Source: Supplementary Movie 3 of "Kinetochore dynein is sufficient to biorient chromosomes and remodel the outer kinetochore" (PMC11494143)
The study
In the one-cell C. elegans embryo, the authors use RNAi to remove the main microtubule-directed activities from mitotic chromosomes (the Ndc80 module, the kinetochore dynein module and the chromokinesin KLP-19), then compare embryos lacking all of them with embryos in which only one is left.

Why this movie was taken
It shows the "ChrKin-only" state. The embryo is depleted of KNL-1, which is needed to build the outer kinetochore, leaving KLP-19 as the only one of the three activities on chromosomes. GFP::H2b marks chromosomes and GFP::γ-tubulin marks spindle poles; both are in the same channel, shown in grey. Single panel. Each frame is a maximum intensity projection of a 5 x 1.5 µm z-stack from a spinning disk confocal. The methods give 3 s between stacks for chromosome dynamics; playback is 18 times real time. No clock or scale bar is visible in the frames seen.

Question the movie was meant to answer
How are chromosomes positioned and oriented relative to the spindle poles over time, and do they segregate, when only the chromokinesin is present?

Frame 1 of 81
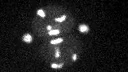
This is the first mitosis of a C. elegans embryo, as the maternal and paternal genomes come together between two centrosomes. GFP::γ-tubulin marks the centrosomes as two round bodies on opposite sides of the chromosomes, and GFP::H2b marks the condensed chromosomes as rods. These chromosomes are holocentric, so each sister normally builds a kinetochore along its whole length. In controls, dynein at the kinetochore helps capture microtubules early, Ndc80 then makes end-on attachments that turn sisters to face opposite poles, and KLP-19 on the chromosomes is thought to push them away from the poles. Without KNL-1 the outer kinetochore is not built, so the movie asks what KLP-19 can do alone.

The embryo appears to be close to nuclear envelope breakdown. A faint haze, probably soluble histone, still fills two adjoining rounded areas, the clearest around the upper chromosomes, as expected for two pronuclei. The chromosomes are condensed but scattered across both, with no plate. Fewer than the expected twelve can be resolved, since some overlap or lie outside the stack. The two central rods lie roughly along the pole-to-pole axis, whereas a bioriented chromosome would lie across it; one frame cannot say whether microtubules put them there.

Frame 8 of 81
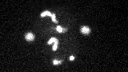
The two pronuclei are losing their barrier, so spindle microtubules can begin to reach the chromosomes. The nuclear haze falls by about 40% over 21 s but still outlines both pronuclei faintly, as expected if soluble GFP::H2b leaks out through an envelope that is becoming permeable; this supports the earlier reading.

As the haze fades, the chromosomes begin to gather. The outlying ones, above and below, shift modestly inward, and none runs to a centrosome. The biggest rearrangement comes in the last few seconds, when the upper two meet in an arc and a central rod appears joined to a dimmer neighbour as a hook. These are probably separate chromosomes touching or overlapping in projection. One upper chromosome has turned from along the pole-to-pole axis to across it, but orientations remain mixed.

Pushing by KLP-19 along newly arriving microtubules could explain the inward drift, though collapse of the nuclear space or growing microtubules could too. The centrosomes stay the same distance apart, so the poles have not yet begun to separate.

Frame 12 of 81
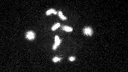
The envelope barrier is now largely gone, with only about a third of the nuclear haze left, and the chromosomes are reorienting among the spindle microtubules without forming a plate. Over about 12 s the central hook closes into a compact body lying across the pole-to-pole axis, near the midpoint between the centrosomes. The upper pair comes apart and ends nearly touching again, which supports the reading of separate chromosomes. Its left member moves away from the nearer pole in the last 6 s, while the other drifts past the midpoint.

A dim central chromosome also comes into view as a bright rod pointing toward the right centrosome, but it keeps its distance from that pole. Its neighbour swings nearly into line with the axis and back, so it has no stable orientation.

Such loose turning fits chromosomes lacking end-on attachments. KLP-19 pushing could help hold them off the poles, but this is not separable here from passive movement with the spindle. The centrosomes have moved apart by only about 3%, too little to call elongation.

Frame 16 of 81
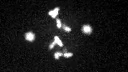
The chromosomes are gathering into a loose, crooked band midway between the centrosomes, still without a shared orientation. The rod above the spindle centre drifts to the midpoint and, mostly within one 3 s step, swings from oblique to nearly across the pole-to-pole axis, then stays there. The right member of the uppermost pair moves back toward the middle and packs against its partner. Below, the outlying pair moves inward; its right member shifts somewhat toward the midpoint, though it remains nearer the right pole, and turns lengthwise along the axis.

Even pushing by KLP-19 from both poles could centre chromosomes this way without fixing which face each sister turns to a pole, though microtubule crowding could contribute. The effect is uneven: the chromosome nearest the right pole neither advances nor retreats. The compact central body reopens into a V, so its closure was transient and it probably holds two touching chromosomes. Kinetochore-null spindles are known to elongate prematurely, but here pole separation is unchanged; the spindle only tilts slightly.

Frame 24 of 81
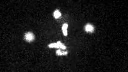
The chromosomes continue to gather midway between the centrosomes, but their orientations remain unstable. The one nearest the right centrosome, which had held still, now backs away and swings across the pole-to-pole axis. It dims as it turns, probably tipping partly out of the stack, then lines up end to end with its neighbour. A single bright rod soon stands there, across the axis; a fainter body above it fades from view, so which chromosome is which becomes uncertain.

Retreat from a pole fits KLP-19 pushing, though passive microtubule flow or crowding could contribute. The lower chromosomes show how little this fixes orientation: the V collapses within about 6 s as its right arm topples from across the axis, while its left arm comes to point roughly toward the left centrosome without moving closer. Below them, the outlying pair packs together.

The centrosomes move steadily apart by about 6% over 24 s, perhaps the start of premature elongation with few attachments to resist cortical pulling. No sisters visibly separate.

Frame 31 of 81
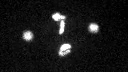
The chromosomes stay gathered midway while the poles move apart, which is what weak or absent attachment to the poles would produce. The centrosomes separate by another 9% or so over 21 s, ending about 17% farther apart than at the start; the study's control embryo, at the same time after losing its nuclear haze, has lengthened by only about 8%. This strengthens the case for premature elongation, yet no chromosome follows either pole and no sisters visibly part.

The central chromosome shows that its orientation can be lost and regained. Its upper half swings toward the left centrosome over about 9 s, bending the rod. It then swings back, and the lower end bends briefly before the rod straightens nearly across the axis, close to the midpoint. Such bending suggests uneven forces along its length, perhaps KLP-19 pushing on different microtubules, though passive buffeting is possible.

Below, the arm pointing toward the left centrosome withdraws and folds into a compact cluster, most abruptly near the end. Above, a faint body brightens beside the uppermost chromosome and lies roughly along the axis, probably the one that faded earlier returning into the stack. The chromosomes are thus centred without a shared orientation.

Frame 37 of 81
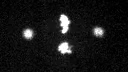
The chromosomes are drawing into a narrower band between the poles while the spindle keeps elongating around them. The centrosomes separate by another 6% or so over 18 s, almost entirely through movement of the right one, which also brings the spindle axis nearly level. The upper chromosomes shift toward the midpoint and pack into a column across the axis, absorbing the body that lay along it. Opposing pushes by KLP-19 would produce this centring, though microtubule crowding could help. No chromosome follows the departing pole and no sisters visibly part, as expected without load-bearing attachments.

Better alignment does not mean stable orientation. The central rod's free end swings from leaning left to leaning right within one 3 s step, straightens gradually, then curls left again. The lower cluster stays separate across a gap near the spindle axis; its cleft closes and short, dimmer arms project toward the right pole. The column's alignment may therefore reflect packing rather than biorientation; overlap hides how each sister faces.

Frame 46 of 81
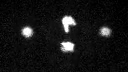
The chromosomes stay centred while the spindle stretches, so centring does not depend on a fixed spindle length. Over 27 s the poles part steadily by another 11% or so, mostly through movement of the right centrosome. Both chromosome groups drift the same way by about half that pole's movement, which keeps them near the moving midpoint. Opposing KLP-19 pushes from the two poles would rebalance this way, though passive carriage with the spindle's microtubules is possible.

The upper column was indeed only packed, because it soon opens into two arms joined at the top. The left arm curls, then straightens across the axis, while the right shortens and finally swings out toward the right pole. These are probably neighbouring chromosomes loosening, since neither arm runs to a pole as a segregating sister would. The lower cluster withdraws its projections toward the right pole, then frays on its left-facing side. The two groups remain apart across the spindle axis.

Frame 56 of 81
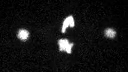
The spindle keeps elongating without pulling its chromosomes apart, so pole movement and chromosome movement remain uncoupled. The centrosomes separate by another 11% or so over 30 s, making the spindle about half again as long as at the start. The right pole does most of the moving at first, then the left one takes over. As both poles have now moved outward by similar amounts, the midpoint barely shifts and the chromosomes stay near it, consistent with opposing KLP-19 pushes but also with passive retention among the microtubules.

Their arrangement remains fluid. The arm pointing toward the right pole folds back, briefly making the upper group a compact wedge, then the group reopens into two arms pointing toward the spindle axis. The lower cluster rounds up, stretches across the axis, then splays abruptly, with one short projection toward the right pole. The gap between the groups narrows. These look like chromosomes repacking: no two sets move toward opposite poles, and individual sisters cannot be resolved.

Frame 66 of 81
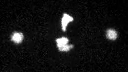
The spindle keeps stretching, still without dividing its chromosomes. The centrosomes separate by another 9% or so over 30 s, leaving the spindle about two-thirds longer than at the start. The left pole dips and the right rises, tilting the spindle a few degrees before it partly levels again. Such rocking suggests uneven cortical pulling on the two poles. In the last 6 s both poles shift leftward and the chromosomes go with them, staying near the midpoint; this joint shift favours carriage with the spindle, while KLP-19 pushing may still help keep them centred.

The chromosomes continue to repack. The upper group's right arm swings out, then folds back, leaving a wedge that tapers toward the spindle axis. Within the lower cluster a short body on the right, away from the axis, nearly detaches about 12 s into the interval, which fits several loosely packed chromosomes rather than one fused mass; within about 6 s it closes up again. The cluster also loses its left-facing bulge, while a dimmer arm, probably one chromosome or its end, reaches toward the right pole but advances little. Both groups remain beside the midpoint across a persistent gap, with no sister sets moving apart.

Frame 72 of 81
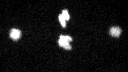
The spindle has begun a fuller rocking, which points to strong cortical pulling on its poles. The left pole swings up and the right down until about halfway through these 18 s; the swing then reverses, ending with the right pole higher again. In other C. elegans zygotes, rising cortical pulling drives such oscillations around the metaphase-anaphase transition (PMC7147112). In the study's control embryo sisters part about 3 min after half the nuclear haze is lost, a time this embryo has just reached, so the cell cycle has probably advanced even though the chromosomes have not divided. The poles also part by another 6% or so, making the spindle about three-quarters longer than at the start.

The chromosomes remain near the moving midpoint and shift with the spindle, again favouring passive carriage, perhaps with KLP-19 helping to keep them centred. Their packing still changes: the upper wedge's right arm folds toward the spindle axis, then a left-facing shoulder appears within one 3 s step. The lower cluster's arm turns away from the axis and shortens instead of reaching the right pole, while a second lobe emerges beside it. These are local rearrangements; no sister sets separate toward opposite poles.

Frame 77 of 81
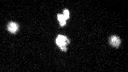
The spindle is rocking back the other way, which strengthens the case for strong cortical pulling of the kind seen around anaphase in other zygotes. After about 3 s of little rotation, the left pole rises and the right falls steadily, turning the pole-to-pole axis by about 9° without yet reversing. The poles part by only another 3% or so, mainly because the left one moves outward, so the vigorous transverse motion adds little length.

The chromosome masses remain beside the moving midpoint and turn with the spindle. Before the rotation starts, the upper one drifts left on its own. Once the poles swing, the lower mass moves left and the upper slightly right, so the line joining them turns the same way through about 9–10°, step for step with the axis. This close following suggests that the masses are embedded in the spindle's microtubules, with KLP-19 perhaps still helping to centre them.

The chromosomes also keep repacking: a cleft deepens between the upper group's lobes, while the lower cluster's right-facing arm folds back into a dim loop against it. These lobes are probably overlapping chromosomes rather than separating sisters, since no two sets move toward opposite poles.

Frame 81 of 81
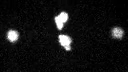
The spindle's rocking reverses again, as expected if cortical pulling on the two poles stays strong and uneven. Both poles first shift together with little rotation. Over the next 9 s the left pole drops and stalls while the right rises, turning the axis about 9° through level. The poles separate by only about 2% more, leaving the spindle roughly 85% longer than at the start.

The chromosomes turn with the spindle: the upper group shifts left and the lower right, so the line joining them turns the same way but further, by about 14–15°. They therefore still follow the spindle's microtubules, with some movement or repacking of their own. The gap between groups narrows abruptly as the rotation starts, the upper cleft becomes shallower, and the lower cluster's dim loop merges into its mass.

The movie ends after about 4 min with chromosomes near the midpoint and no sister sets moving poleward. That fits KLP-19 helping to centre chromosomes but not stably orienting or segregating them without KNL-1. In the study's embryo lacking all three activities, the spindle also lengthens, but the chromosomes lie along its axis, strung over nearly half its length; here they cover about one-seventh. That comparison, of one embryo each, supports KLP-19 as the cause of the compact centring.

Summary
In this zygote, KNL-1 loss removes the outer kinetochore, leaving KLP-19 as the only one of the three activities on chromosomes. At 0 s, condensed chromosomes lie scattered across two adjoining pronuclei between the centrosomes. The nuclear haze falls by about 40% by 21 s and two-thirds by 33 s, as the envelope opens to spindle microtubules. By 45 s the chromosomes have gathered loosely near the spindle midpoint with mixed orientations. From about 90 s they form two compact groups, one on each side of a gap present from the start, that bend, fold and repack without merging.

Premature spindle elongation begins at about 50 s. The poles end about 85% farther apart than at the start, as expected when few attachments resist cortical pulling; the study's control levels off at about 28% until its sisters separate. From about 195 s the spindle rocks, suggesting that the cell cycle advanced towards anaphase. The chromosomes shift and turn with it but stay near the midpoint to 240 s. Opposing KLP-19 pushes probably help centre them, while attachment to or crowding by spindle microtubules may carry them along.

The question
Positioning is clear: chromosomes move from scattered (frame 1) to roughly midway between the poles (frames 16–37) and remain there as the poles part (frames 37–81), covering about one-seventh of the spindle's length. In the study's embryo that also lacks KLP-19 (Movie 2), they instead lie along the axis over nearly half of it, which supports KLP-19 as the centring activity, although each condition is one embryo. Orientation is only partly answered. Individual rods turn along, across and oblique to the axis in frames 8–31, so none shows lasting biorientation; later packing hides how sisters face. No segregation is seen: through frame 81 no two chromosome sets move to opposite poles. The control's sisters part about 3 min after half the haze is lost, a time this movie passes by about 30 s, so simple lack of time is unlikely, though a delay cannot be excluded.

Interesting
1. The two chromosome groups never merge, and the gap between them can be followed back to the boundary between the pronuclei, so they are probably the maternal and paternal genomes. The control closes this gap within about a minute of losing its haze; the embryo without KLP-19 also ends with two rows. Remnant membranes persist between parental chromosomes, and their scission fails in zygotes without kinetochores (PMC8956289), so such a barrier may hold the groups apart here. I am confident of the gap, less so of the barrier. Image LEM-2 with one parent's histone labelled.

2. The spindle lengthens from about frame 18 without a late burst, even when rocking begins, and more than in the embryo lacking all three activities (about 80% against 50–55% at matched times). Cortical pulling may act well before anaphase with little chromosome-based resistance, and KLP-19 may add length; its depletion alone shortens metaphase spindles (PMC10634869). I am fairly confident of the trend but not of the cause, with one embryo each. Track poles in more embryos, with and without GPR-1/2.

3. The right centrosome grows dimmer than the left from about frame 36, though the two stay similar in width. The right one is also dimmer at the end of the control and of the embryo lacking all three activities, so this is probably not caused by KNL-1 loss. A normal anterior-posterior difference is possible, since the posterior centrosome disassembles differently in telophase (PMC13643532), but depth in the stack could also explain it. My confidence is low. Mark the posterior and use deeper stacks.

